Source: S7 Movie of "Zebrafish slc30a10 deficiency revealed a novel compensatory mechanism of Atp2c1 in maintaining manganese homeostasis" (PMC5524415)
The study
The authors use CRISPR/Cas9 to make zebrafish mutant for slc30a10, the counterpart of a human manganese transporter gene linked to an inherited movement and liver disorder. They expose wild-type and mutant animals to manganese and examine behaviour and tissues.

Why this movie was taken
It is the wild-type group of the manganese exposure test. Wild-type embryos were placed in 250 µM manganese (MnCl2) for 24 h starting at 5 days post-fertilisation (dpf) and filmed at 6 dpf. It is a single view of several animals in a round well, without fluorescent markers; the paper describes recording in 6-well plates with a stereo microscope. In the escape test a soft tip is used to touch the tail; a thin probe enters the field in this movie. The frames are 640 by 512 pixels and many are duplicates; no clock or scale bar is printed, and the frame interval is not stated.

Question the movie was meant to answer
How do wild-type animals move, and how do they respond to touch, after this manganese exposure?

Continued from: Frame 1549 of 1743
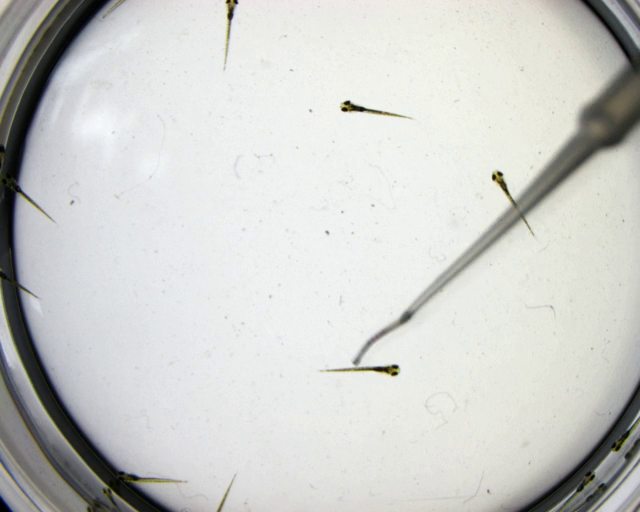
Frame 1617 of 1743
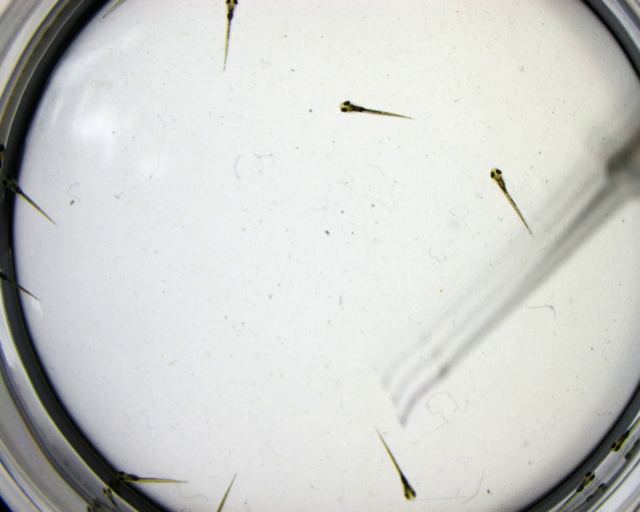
The central larva fires its third escape under the tip, so its touch-to-muscle pathway recovered after the earlier bursts. This makes the habituation I suggested earlier unlikely, at least as a full block. It lies still as the tip comes to overlap its mid-trunk from the left. It then departs so fast that its old outline is still faintly blended in when a curved body appears ahead. The bend is toward its right, away from the tip, as expected if trigeminal or Rohon-Beard/dorsal root ganglion input recruited Mauthner-type cells on the touched side, whose axons cross to drive opposite trunk muscle.

A blurred tail suggests alternating beats followed. The larva slows, then stops about one and a half body lengths away with a straight trunk, turned roughly 65° to its right. Its two earlier escapes ended within about 25° of the old heading, but this time no counter-turn restored it, so direction varies.

The other open-water larvae stay still, again showing a local response. The defocused probe then moves close to the escaped animal's tail without provoking another escape.

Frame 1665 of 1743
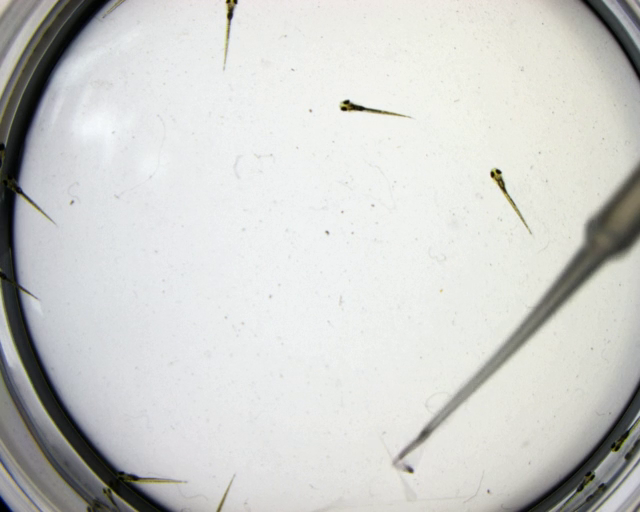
The central larva escapes a fourth time, and only shortly after the last, so its touch-to-muscle pathway is ready to fire again after a brief rest. It lies straight and still while the tip comes down beside its tail and trunk on its left. A narrow gap still shows just before the escape, and the tip shifts toward the trunk in the same sampled step in which the larva leaves; only a fading outline blended into the frame marks where it lay. A faint curved smear runs to its right and ends nearly a body length from its old head position, at the lower well edge, with its far part lying almost across the old heading. It therefore turned strongly away from the tip and probably swam out of view. That direction again fits left-side touch neurons recruiting Mauthner-type cells that drive right trunk muscle, but its first bend and posture recovery cannot be seen.

The repeat weakens the case for strong habituation or rapid muscle fatigue in this animal after manganese. The delay near the tip again suggests that firm contact is needed, though contact itself is not proven. The other open-water larvae stay still, including the right-hand one beside the shaft, so the response remains local.

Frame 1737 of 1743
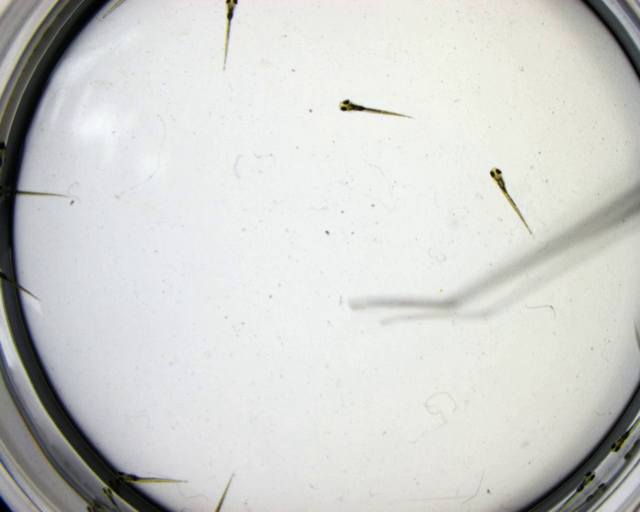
One left-wall larva now engages its own turning circuit without touch. Its tail holds still until the probe lifts, then breaks into faint traces and sharpens in a new direction, so the body has pivoted about 40° to its left, although the wall hides its head. Hindbrain reticulospinal neurons probably biased trunk contraction to that side. The tip is several body lengths away, so the turn may be spontaneous or prompted by a neighbour at the wall or moving water. This animal can therefore turn after manganese, but its touch response remains untested.

The larva that just escaped does not return to open water as its remnant fades, so its recovery of posture stays unjudged. The right-hand larva stays straight and quiet as the shaft passes its tail tip, again showing that this disturbance need not drive its bouts. A dark, tail-like shape enters at the right wall by the end, perhaps another larva moving. The open-water larvae rest, so no general overactivity follows the repeated escapes.

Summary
Larval touch neurons feed reticulospinal and spinal circuits that contract trunk muscle on alternate sides. Slc30a10 is known to export manganese, and probably helps protect these circuits. Times are frame numbers because the real interval is unknown.

The open-water larvae rested until after frame 449. By 673 and 813 the right-hand larva made small turns, and the upper-edge larva turned at the same moment as one of them. The central larva then escaped from the tip four times: by 965, 1177, 1617 and 1665. Where a first trace was caught, it lay away from the tip. The lower-left larva escaped by 1217, the second animal to do so, and two wall larvae on its path shifted afterwards (1281). The central larva stopped upright after its first three escapes; the final rest of the lower-left larva, and of the central larva's last escape, was not seen. Between escapes, others made weak tail beats and routine turns (1281–1441), and a left-wall larva turned by 1737.

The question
Largely answered for a few animals. After manganese, these wild-type larvae mostly rest dorsal-up with straight trunks (frames 1–449). They make occasional turns and weak tail beats (673, 813, 1329–1441), without sustained circling or rolling. When the tip reaches the body, two animals escape fast: the central larva four times and the lower-left larva once. Open-water neighbours do not escape with them. Touch-evoked swimming therefore survives this exposure in both.

The study's other movies help. Unexposed wild-type larvae (S3) also make no visible bout before the probe arrives, can lie still with the tip over the tail, then dash away, so neither the stillness nor the delay here need come from manganese. Mutants given the same dose (S8, S10) differ: many lie on their sides or bent, and one is displaced by the probe without dashing away and ends on its side. Contact force was not visible, some departures could be spontaneous, and most larvae were not clearly touched. With one view and no known frame interval, response rate and speed cannot be compared.

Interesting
1. The right-hand larva turned left in every clear turn, rotating about 140° overall. This could be a hindbrain turning bias, known to last several seconds and sometimes longer (PMC4841782), or repeated avoidance of the shaft. The direction is certain, the cause is not; an untouched larva in the unexposed movie also rotated one way, to its right. Track single larvae without a probe, with and without manganese, and image hindbrain calcium.

2. The central larva escaped four times, yet each time stayed still while the tip lay near or over it. Pressure may need to reach threshold, with little of the habituation known for touch-evoked escapes (PMC6449028). I am confident of the repeats, but not of contact. Deliver measured touches under high-speed video, at set intervals, to exposed and unexposed larvae.

3. The untouched larva above the centre slowly yawed about 19° to its right and drifted about a quarter of a body length (frames 1–1441), with no tail bend seen. The yaw began before the probe came, was fastest between about frames 870 and 1300, and almost stopped later. A loose particle nearby also drifted, in another direction, so water currents are plausible; pectoral-fin strokes could add to it. The change is clear, but active control is a guess. Film its fins closely and compare it with anaesthetised larvae and drifting beads.

